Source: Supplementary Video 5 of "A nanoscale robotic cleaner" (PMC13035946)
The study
The authors build transparent silica discs carrying gold nanorods, designed so that an unfocused 980 nm laser both pushes the disc and sets its orientation. Linear polarization is used for driving and short circularly polarized pulses for turning. They test steering in water and what happens when the robots are among bacteria.

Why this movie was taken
It is the microrobot test with bacteria. One microrobot (disc 1.5 µm across) is in a liquid cell with a mixed, diluted suspension of rod-shaped Escherichia coli (Nissle 1917) and spherical Staphylococcus carnosus (TM300), washed and put in water. No fluorescent marker is described; the yellow tint is not explained. Single panel, 100× oil objective; the camera records at 30 fps, but no clock is printed and playback speed is not given. Printed labels show whether the laser is on or off; the arrow after "Polarization" shows the current polarization. Objects at other heights may look blurred. Laser intensity for this movie is not stated. Scale bar 1 µm.

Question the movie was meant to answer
How do the microrobot and nearby bacteria of the two species behave towards each other with the laser on and off, and does the robot's response to polarization change?

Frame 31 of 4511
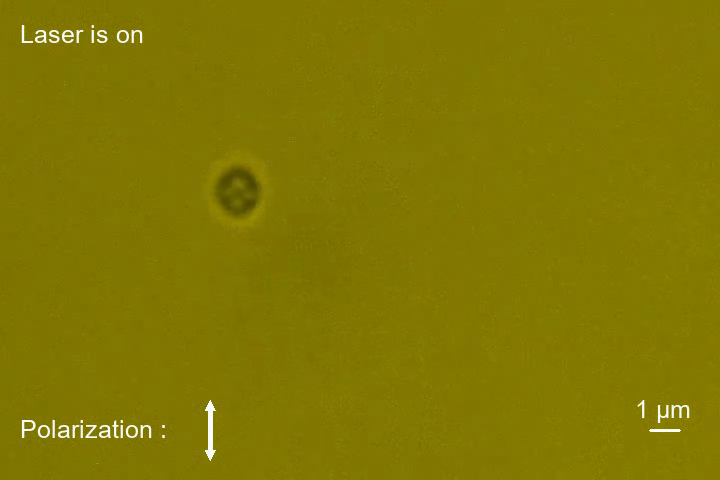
The system is a mixed bacterial suspension sharing water with one light-driven robot. *E. coli* Nissle is a Gram-negative rod, typically about 2 µm long, that can swim with rotating flagella, although washing into nutrient-free water may leave cells with sheared flagella or little energy. *S. carnosus* is a thick-walled, non-motile coccus of roughly 0.5–1 µm that often stays in pairs or clusters after division, so it should move only by Brownian motion and flow. The robot is about as big as these cells, so at this scale viscosity dominates and anything it moves stops when the push stops.

The experiment asks whether laser light draws cells and robot together. Gold nanorods absorb some near-infrared light, so local heating could drive thermophoresis or flow along surfaces, and optical forces could also act. Comparing laser on with laser off should separate these from chance contact or adhesion, and attached cells would add drag that might alter steering.

At this moment the robot is almost certainly the lone ringed body, since its width matches 1.5 µm. The laser is on with linear polarization, yet no bacterium is resolved touching it or nearby; the faint shadow beside it is uneven illumination, not a cell. This is the cell-free starting state, and one frame cannot show motion.

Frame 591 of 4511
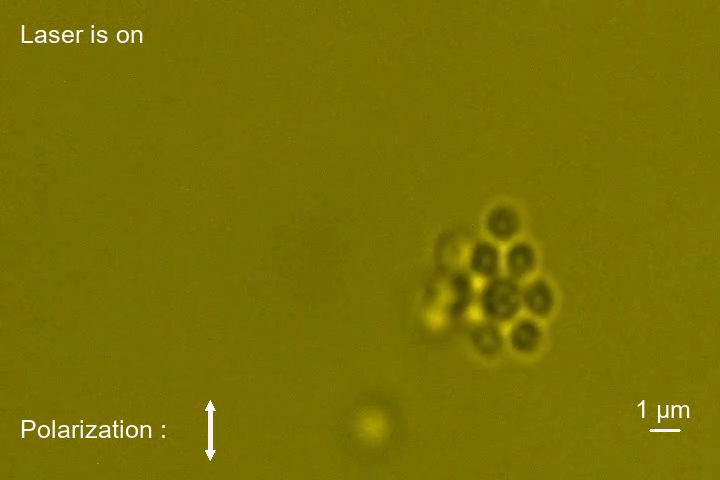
The robot is collecting bacteria while the laser stays on. It drives about almost bare at first, then gains three *S. carnosus* cocci and one *E. coli* rod lying alongside within about half a second (at 30 fps). Later the gap to a free coccus closes from about 8 µm to contact in under a second as robot and cell come together. It now carries a close-packed raft of at least six sharp cocci, plus blurred cells at other heights, one perhaps the rod. Recruitment, not division, explains this: cells in water could not multiply in tens of seconds.

Non-motile cocci must be brought in by the robot running into them, by flow or by attraction, probably heat-driven around the gold; in other work plasmonic heating gathers *E. coli* by far-field convection and by thermophoresis acting over roughly 10 µm [PMC8367256]. The outermost coccus touches cocci but not the robot, so the pull reaches past the first layer or the cells stick together.

Steering survives this load. The pattern on the robot's face is stretched at right angles to horizontal polarization and becomes squarer or wider under vertical polarization, in the bare and the loaded robot alike. The raft makes its own slower net half turn, with neighbours in the same order, and keeps its heading across several of these switches. The robot therefore seems able to turn inside its ring of cells.

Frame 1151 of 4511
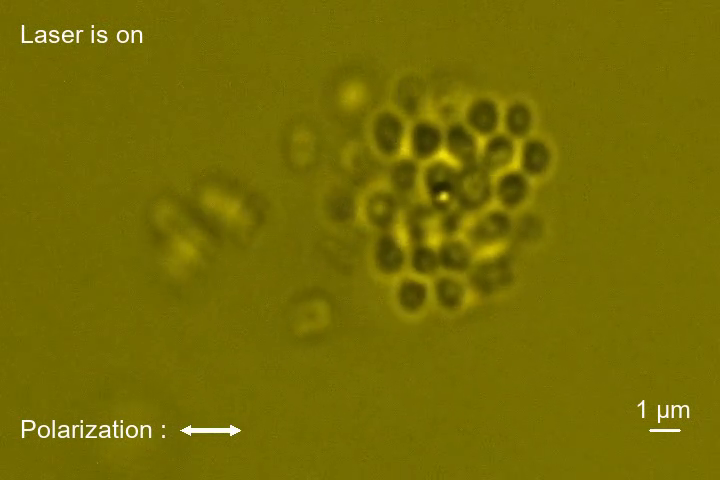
The robot is now the core of a growing colony-sized aggregate: the raft has built up from a handful of *S. carnosus* to more than twenty cells, mostly one layer thick and in patches of near-hexagonal packing. The farthest sharp cocci sit about 4 µm from the robot, several cells out. That favours a pull reaching beyond direct contact, probably heat-driven flow along the nearby surface or thermophoresis, though coccus-to-coccus sticking could also build outer layers.

The raft is not rigidly glued. Midway its edge is loose, with cocci standing slightly apart, then it is compact again, as if cells can shift and settle. More cells, some elongated and perhaps *E. coli*, lie out of focus to one side and are not yet incorporated.

Robot and raft turn separately. A bright speck on a cell next to the robot now marks the raft, which swings back and forth by half a turn or more and then holds nearly one heading through several polarization switches. The robot's face pattern meanwhile usually matches the polarization shown, so a steady raft does not mean a slowed robot. Its steps across the field are shorter than when it was bare, probably because the load adds drag, although a change in laser power cannot be excluded.

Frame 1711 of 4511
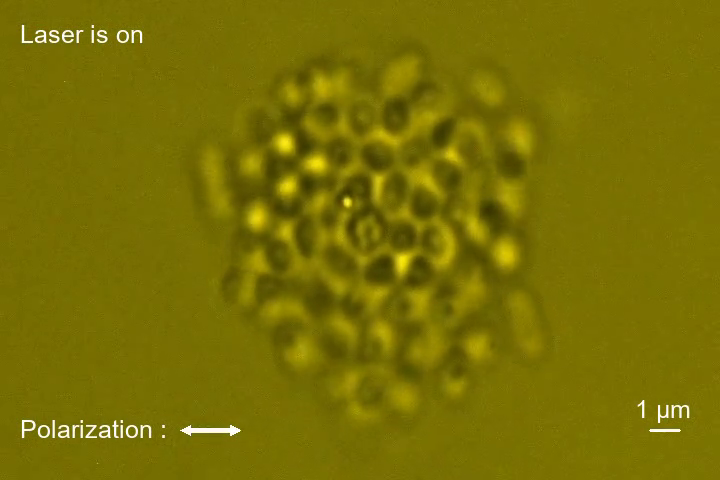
The robot-centred aggregate keeps recruiting bacteria: its area has roughly doubled, widening from about 7–8 µm to about 10–12 µm, with several dozen cells and only the middle in good focus. Most are *S. carnosus*. Its outer cells now sit at different heights, so the single-layer raft is probably curving or stacking. Elongated cells, probably *E. coli*, lie along the rim. Non-motile cocci gathering this far from the robot again suggest long-range transport, such as heat-driven flow, but adhesion between cells could also retain them while the laser stays on.

In the second half of the interval the raft begins to spin steadily counterclockwise, at about 55° per second if playback is 30 fps, with the inner cocci keeping their arrangement. The spin carries on through vertical and horizontal polarization alike. The robot's face does not go round with it: it changes within about a quarter of a second of each switch and matches the polarization in nearly nine of ten moments. The light therefore still sets the robot's orientation, while something else turns its bacteria. Brownian rotation is far too weak for such persistent turning of so large a body; an asymmetric heat-driven flow or torque passed on through the water are possible causes.

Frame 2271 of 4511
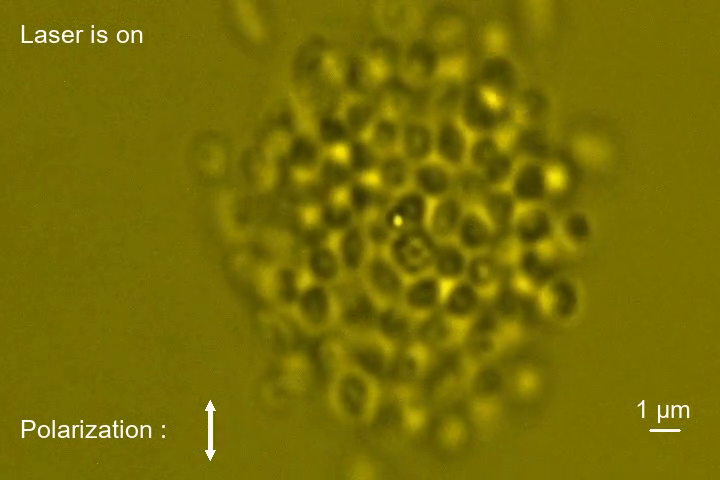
The aggregate is still gaining bacteria under continuous illumination, but more gradually: it has grown from about 10–12 µm to roughly 12–14 µm across. Loose cocci stand a few micrometres off its edge early on, and the later raft is larger, so some were probably drawn in. The blurred cells and a rod near the rim now may be the next recruits.

The raft behaves like a solid. The same cocci, with the same gap between two of them, surround the robot at the start and end although they have made about two full counterclockwise turns in between, at the same rate from the robot's edge out to about 5 µm. This tempers my earlier "not rigidly glued": looseness is mainly at the rim. Persistent contacts fit strong light-driven holding, adhesion or both.

The robot is not part of that solid. Its face pattern matches the polarization at nearly every moment and changes promptly at the switches, some with a brief circular pulse, while the raft turns past it at about 40° per second. The first layer of cocci is thus either slightly separated from the robot or able to slide on it, and the load's heading says little about steering.

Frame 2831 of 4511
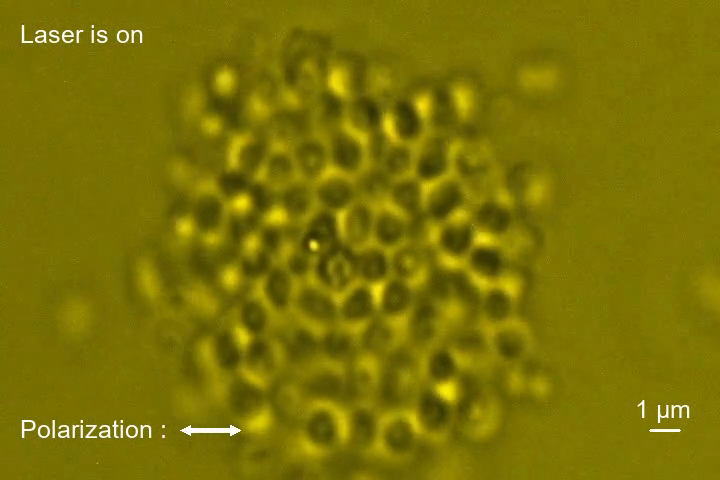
The bacteria now form a solid-like disc that spins around the robot, while recruitment slows further. The aggregate is about 13–14 µm across, with its area up by only about a sixth, and a few blurred cells, some elongated and perhaps *E. coli*, sit at or just off its rim. Attraction probably weakens with distance, or the nearby water is depleted of cells.

Rigid behaviour reaches several cells out. *S. carnosus* cocci three or four layers from the robot keep their neighbours through about two full counterclockwise turns, ending only about 20° from where they began. Rotational drag rises roughly with the cube of width, so this load should resist turning several hundred times more than the bare disc. Its steady spin of nearly 40° per second therefore needs a sustained torque on the raft, from flow or from the illuminated robot, which the movie does not identify.

The raft's heading is unrelated to the polarization, but the robot's own orientation follows it closely: the face pattern fits the polarization in almost every moment of this interval, through long horizontal and vertical stretches. The heavy load has not visibly altered the robot's orientational response, probably because cells a small distance from its surface exert little torque on it.

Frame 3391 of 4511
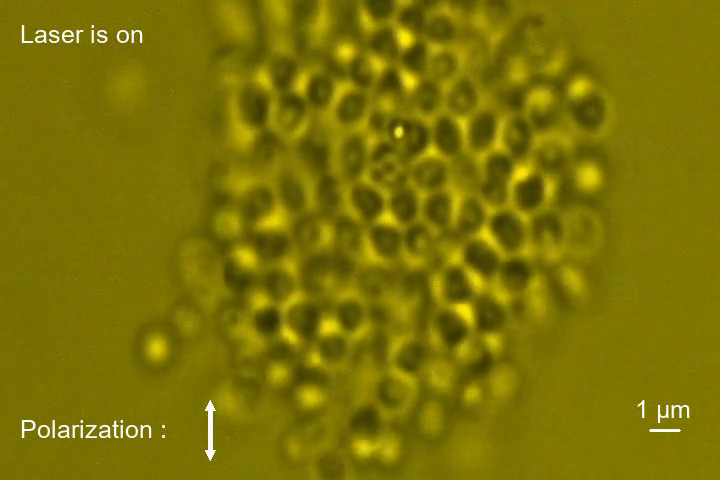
The bacterial raft is still turning counterclockwise around the robot, but its spin has slowed sharply. In the first half it makes most of a turn at about 26° per second, then creeps at only about 4–5° per second, in the same direction throughout. This creep continues through vertical, horizontal, a circular pulse and vertical polarization without reversal or realignment. During the same switches the robot's face changes promptly to fit each linear polarization. The slowdown therefore belongs to the raft and whatever drives it, not to a loss of the robot's response.

Mechanical coupling now seems to reach the rim: a dark, paired-looking body over 5 µm from the robot sweeps round with the raft, and a row of *S. carnosus* tilts with it later.

Recruitment is slow but continues. Bacteria now extend nearly 10 µm from the robot on one side, against about 7–8 µm before, and the aggregate spans at least 15 µm, so growth is lopsided. A blurred coccus near the rim may be joining. With the laser still on, adhesion and light-driven holding remain inseparable.

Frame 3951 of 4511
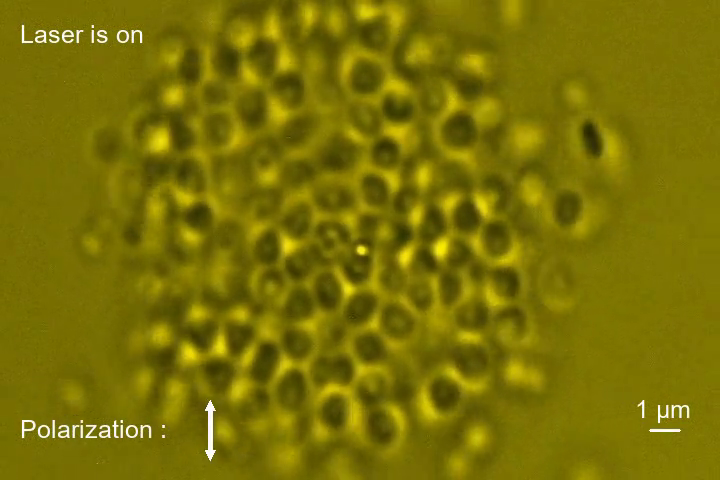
The bacterial raft is spinning quickly again, so the slowdown I described earlier was not a lasting limit set by drag. It makes about one and two-thirds counterclockwise turns, averaging about 30° per second, and the *S. carnosus* neighbours of the robot stay in the same arrangement, so the raft is still solid-like out to at least 6 µm. The robot again keeps its own orientation: its face pattern changes at the brief spell of horizontal polarization and changes back when vertical polarization returns, while the raft turns on past it.

The outermost bodies are coupled less tightly than I suggested. A dark, rod-like or paired body about 7–9 µm from the robot circles the same way but covers only about half the raft's angle, lingering at times, and finally passes a neighbouring coccus. It is probably loosely held or dragged by the swirling water. At about 1 µm long it is shorter and much darker than the pale, outlined *E. coli* rods seen earlier, so it may be a small cell pair or a particle, and swimming is not needed to explain its path.

Net growth is small: the compact mass remains at least 15 µm long, with stragglers at its rim. The laser is still on, so what holds the raft remains untested.

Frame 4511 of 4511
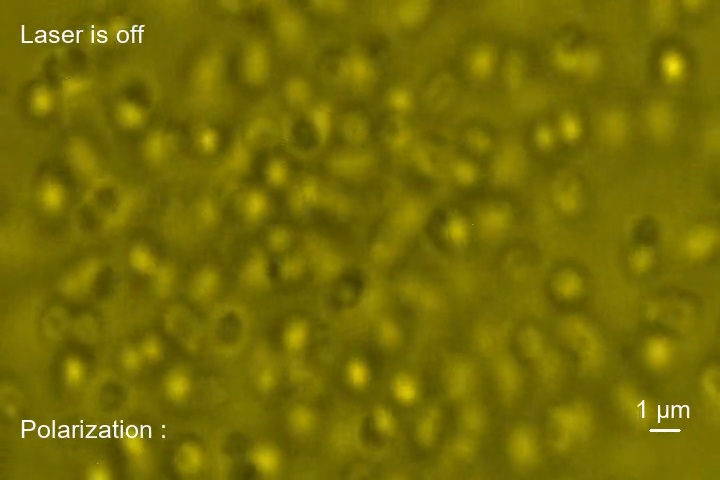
Switching off the laser releases the bacteria, so light-driven attraction, rather than lasting adhesion, was holding most of the load. While the light stays on, the packed *S. carnosus* raft makes more than half a turn around the robot. The laser goes off about 8 s before the end at 30 fps. Within one to two seconds the packing loosens, and by the end cells are spread across the field at many heights, with a few close pairs that may be undivided cocci. This outward, disordered spread fits Brownian motion, which should carry micrometre-sized cells a few micrometres within seconds. It settles my open question: solid-like turning did not require glued contacts.

The robot also loses its imposed posture. Its ringed face stays visible for about the first two to three seconds, then it tips and appears as a thin dark bar of about 1.5 µm near the same place. It goes on alternating between tilted and edge-on views until close to the end, so the bar is the tumbling disc rather than an *E. coli* rod. This is what rotational Brownian motion should do to a disc this small once light no longer holds it flat.

Rapid release fits heat-driven flow, thermophoresis or optical forces, all of which stop with the light, so the mechanism remains unresolved.

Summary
The lit robot acts as a reversible gathering centre for bacteria. Times assume 30 fps playback, which is not confirmed. At about 1 s (frame 31) the robot is bare under linear polarization. By about 20 s it carries at least six *S. carnosus* cocci, and by about 38 s more than twenty, mostly in one near-hexagonal layer. The aggregate reaches about 12–14 µm across by 76 s and at least 15 µm by 113 s, with cells at several heights and recruitment slowing. Division cannot explain growth this fast, so the cells are recruited. Non-motile cocci arriving several cells from the robot suggest transport by heat-driven flow, thermophoresis or optical forces, aided by encounters as the robot moves. From about 50 s the raft spins persistently counterclockwise like a solid, while the robot inside it keeps an orientation set by the polarization. The laser goes off at about 142.5 s; the raft loosens within seconds, cells scatter to many heights as expected for Brownian spreading, and the freed robot tumbles between face-on and edge-on views.

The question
Largely answered for this one robot. Bacteria collect under illumination (frames 31 to 3391) and disperse after switch-off (frames 4281 to 4511), so lasting adhesion did not hold most of the load. Both species probably join, but cocci dominate. The robot's orientational response is retained: the pattern on its face differs between horizontal and vertical polarization when bare, and still does when loaded, matching the polarization in 335 of 342 measured moments after frame 1400 and usually changing within about a quarter of a second of a switch. The raft's heading is no guide to this, because it turns independently. This agrees with the authors' statement that orientation follows linear polarization because cells stay slightly separated from the robot. The loaded robot does take much shorter steps across the field, but stage motion and unstated laser power prevent a firm conclusion about speed. There is one switch-off and no robot-free laser control. The authors favour thermophoresis; similar laser-on assembly and laser-off release of silica beads was attributed to thermophoresis over heated graphene oxide [PMC8901786], but this movie alone cannot exclude flow or optical forces.

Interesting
1. *S. carnosus* dominates the raft. This could reflect stronger attraction of cocci, easier packing, or simply more cocci in the mixture. Confidence is high for the dominance, low for any preference. Test: label each species, mix them at counted ratios, and compare raft with bulk; include non-flagellated *E. coli*.

2. The raft makes about nine turns in one direction in under 100 s, at the same rate out to about 5 µm, through both linear polarizations, while the robot does not turn with it. Brownian rotation of a body this size should give only tens of degrees, so a sustained torque is needed, perhaps from asymmetric heat-driven flow or the illuminated robot. A small dark body 7–9 µm out covers only about half the angle, so coupling fades near the rim. Confidence is high for the spin and its independence, low for the cause. Test: hold one polarization, vary laser power and circular handedness, and track tracer beads by radius.

3. Packed cocci separate after prolonged contact, leaving only a few close pairs. Cell-surface repulsion in low-salt water probably prevents sticking, and would also let the robot turn inside its cage; the pairs may be undivided cells. Confidence is high for separation, low for the cause. Test: vary salt and wall teichoic acids, stain septa, and see whether added salt makes robot and raft turn together.

